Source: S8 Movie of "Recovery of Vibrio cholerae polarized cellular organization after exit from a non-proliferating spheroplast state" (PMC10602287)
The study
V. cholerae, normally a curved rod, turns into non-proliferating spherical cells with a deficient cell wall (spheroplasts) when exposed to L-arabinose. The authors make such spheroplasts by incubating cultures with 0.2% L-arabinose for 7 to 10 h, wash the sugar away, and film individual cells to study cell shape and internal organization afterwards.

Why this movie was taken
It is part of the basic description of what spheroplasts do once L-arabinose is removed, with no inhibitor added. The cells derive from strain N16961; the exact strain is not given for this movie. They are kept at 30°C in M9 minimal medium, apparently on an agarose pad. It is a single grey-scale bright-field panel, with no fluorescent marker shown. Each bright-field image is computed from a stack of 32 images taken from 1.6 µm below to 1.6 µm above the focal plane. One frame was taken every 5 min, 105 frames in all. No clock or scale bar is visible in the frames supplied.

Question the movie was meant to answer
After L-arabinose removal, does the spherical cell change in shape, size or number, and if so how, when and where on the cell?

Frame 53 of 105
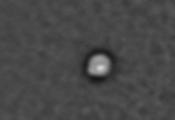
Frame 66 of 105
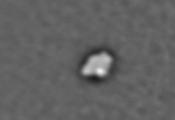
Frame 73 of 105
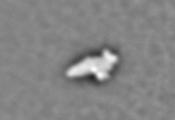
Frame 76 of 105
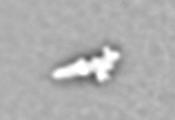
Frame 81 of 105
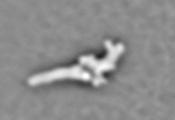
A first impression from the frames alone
The burst of outgrowth may be mostly sphere-to-rod conversion with little gain in volume. The notes read the tripling of projected area as accelerating growth, but a thick sphere and thin rods have very different volume per area. By my rough reading of the sheets, the spheroplast is about 2.5 to 2.8 rod widths across. At 400 min the rod daughter is about 7 widths long and the branched body totals about 9 to 10 widths. Treated as a sphere and cylinders, volume changes only about 1.1 to 1.5-fold while area triples and surface rises about 2 to 3-fold. The later colony seems to gain area roughly sixfold from 400 to 520 min, so biomass growth may become fast only after the first cut. The sphere would then hold several rods' worth of cytoplasm, and outgrowth would mainly add envelope surface. This would also explain the run of divisions without length doubling. The estimate depends on the cube of a blurred width and on the sphere not being flattened.

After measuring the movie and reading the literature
Outline growth overstates volume growth as spheres become rods
In all three round, wall-deficient cholera cells measured (3 of 3), the outline grew more than the modelled volume as the cell turned into rods, so part of the apparent burst is a thick ball being redrawn as thin rods; in the main cell the outline grew almost fourfold and the volume about doubled, assuming round cross-sections.

What could not be tested comes first: no opened movie of this recovery class reports thickness, cytoplasm or dry mass. Volumes below assume round cross-sections, so they are partly a consequence of geometry.

A spheroplast is a thick ball and the cells it makes are thin rods, so outline area is a poor guide to growth while one becomes the other. In 3 of 3 no-engulfment recoveries measured, area gain exceeded modelled volume gain: S8 x3.8 against about x2, S10 x2.9 against x1.5, S9 x2.0 against x1.1-1.3. Windows differ, S10 has near-saturated frames and S9 is undercounted.

In S8, between the first corners (frame 53) and the first separation (frame 81), about 140 min, surface rises about 3.3-fold. Volume rises 2.1-2.3-fold across thresholds. Blur allowances lower this to 1.6; packed-rod spacing suggests rods are wider than measured and raises it to about 2.4. The reader's 1.1-1.5 is too low for S8, but nominally fits the other two cells. The ball is about 2.3-2.6 rod widths across and holds about three times the volume of one reference rod.

On timing, one cell only: volume doubling falls from about 180 min (frames 57-69) to about 80-100 (64-83) and 58-77 after separation, while the later colony outline doubles in about 44 min. Growth therefore quickens before the cut, against the claim that it becomes fast only afterwards, though it stays below the colony rate until about then. All-frame fits are non-monotonic (82, 145, 59, 112 min). Whether separation triggers anything is untested. S10's round cell also gained volume before it deformed.

The main rival is a flattened ball. In S1, one cell of another recovery type, body fluorescence is 1.9-2.5 times that of the arms within single frames. That argues against rod-like thinness, but overlap and moderate flattening remain possible. Periplasm inside the outline is another unmeasured contribution. The A22 control (S16) allows only an area reading.

Fig 1C appears to show this cell. The paper states that Rod-complex inhibition diminished the spheroplasts' volume increase, but in what I read there is no growth curve or surface/volume budget. Nearest known is PMC5854468: recovering B. subtilis rods grow faster than round regions, with volumes from a fixed-height chamber. PMC8009875 reports spheroplasts raising SA/V on outgrowth.

Verdict: a useful, mostly geometric correction to reading area as growth. What remains new is an approximate budget for three V. cholerae spheroplasts. Phase imaging or 3D membrane imaging would settle it.

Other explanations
1) Spheroplast flattened under the pad, so volume gain approaches area gain (about 15-20%). Only indirect test, 1 of 1 cell of another recovery type: in S1 the residual body's YGFP ridge (98th percentile) is 1.9-2.5 times the ridge median at frames 100-110, and the glow is domed earlier. Overlapping arms could contribute, and the fluorescence is a single focal plane. Moderate flattening is not excluded and would raise volume gain.
2) Segmentation, halo or blur makes the effect (about 10%). Thresholds, radius shifts and spacing move S8 volume gain between 1.6 and 2.4, not to 3.8. Frames 75-80 and 84-86 are saturated.
3) Outline includes periplasm, so cytoplasm grew more than the outline (about 20% contribution). The paper reports no periplasmic excess in this class; no marker here.
4) The reader's strict 1.1-1.5: about 15% for S8; matched by nominal values in 2 of 3 cells (S9, S10).
5) Surface synthesis regulated to restart before mass synthesis (about 10-15%). Untested: fixed rod width alone gives the same curves.

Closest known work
Nearest: PMC5854468 (eLife 2018, B. subtilis; opened, passages). Round cells recover rods from small bulges; section 'Rods form from local outward bulges, growing faster than non-rods'; volume doubling times in recovery from a fixed-height chamber. Same: rod-like regions grow faster than round bodies; area needs a height to become volume. Left as new: an approximate area/surface/volume budget for three V. cholerae L-arabinose spheroplasts, model-based.
PMC8009875 (Nat Commun 2021; opened, passages): SA/V set by separate surface and volume rates with a delay of about 10 min; wall-deficient spheroplasts showed increased SA/V on outgrowth from stationary phase; V. cholerae rods included. Differs: not sphere to branched rod.
PMC6463199 (Life 2019; opened, passages): E. coli giant protoplasts; volume per dividing body falls to wild-type size. Differs: far larger, no surface/volume rates.
PMC10350831 (opened, passages): E. coli rods expand surface in proportion to biomass.
PMC4401780 (opened, passages): V. cholerae beta-lactam spheres; no volume analysis in the passages seen.

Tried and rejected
Mass from bright-field brightness: rejected without measurement, because images are reconstructed from a z-stack and rescaled per frame. Integrated YGFP in S1: rejected, display gain changes and green saturates about frames 50-100; only within-frame ratios used. Ball-model volume in the crowded colony: rejected after about frame 90; closed outline used. S16 volumes: rejected, the dark spot breaks the mask and frames saturate; area rises 616 to 1,026 px over 300 frames without rods, so the A22 control says only that outline growth is slow, not how volume behaves. S9 volume dips (3,983 to 3,563 px3, frames 24-30), a segmentation warning. S9 later outline x4.7 over frames 56-85 depends on closing. Division without length doubling was not tested. Searches for remembered L-form and E. coli spheroplast recovery papers returned nothing relevant.

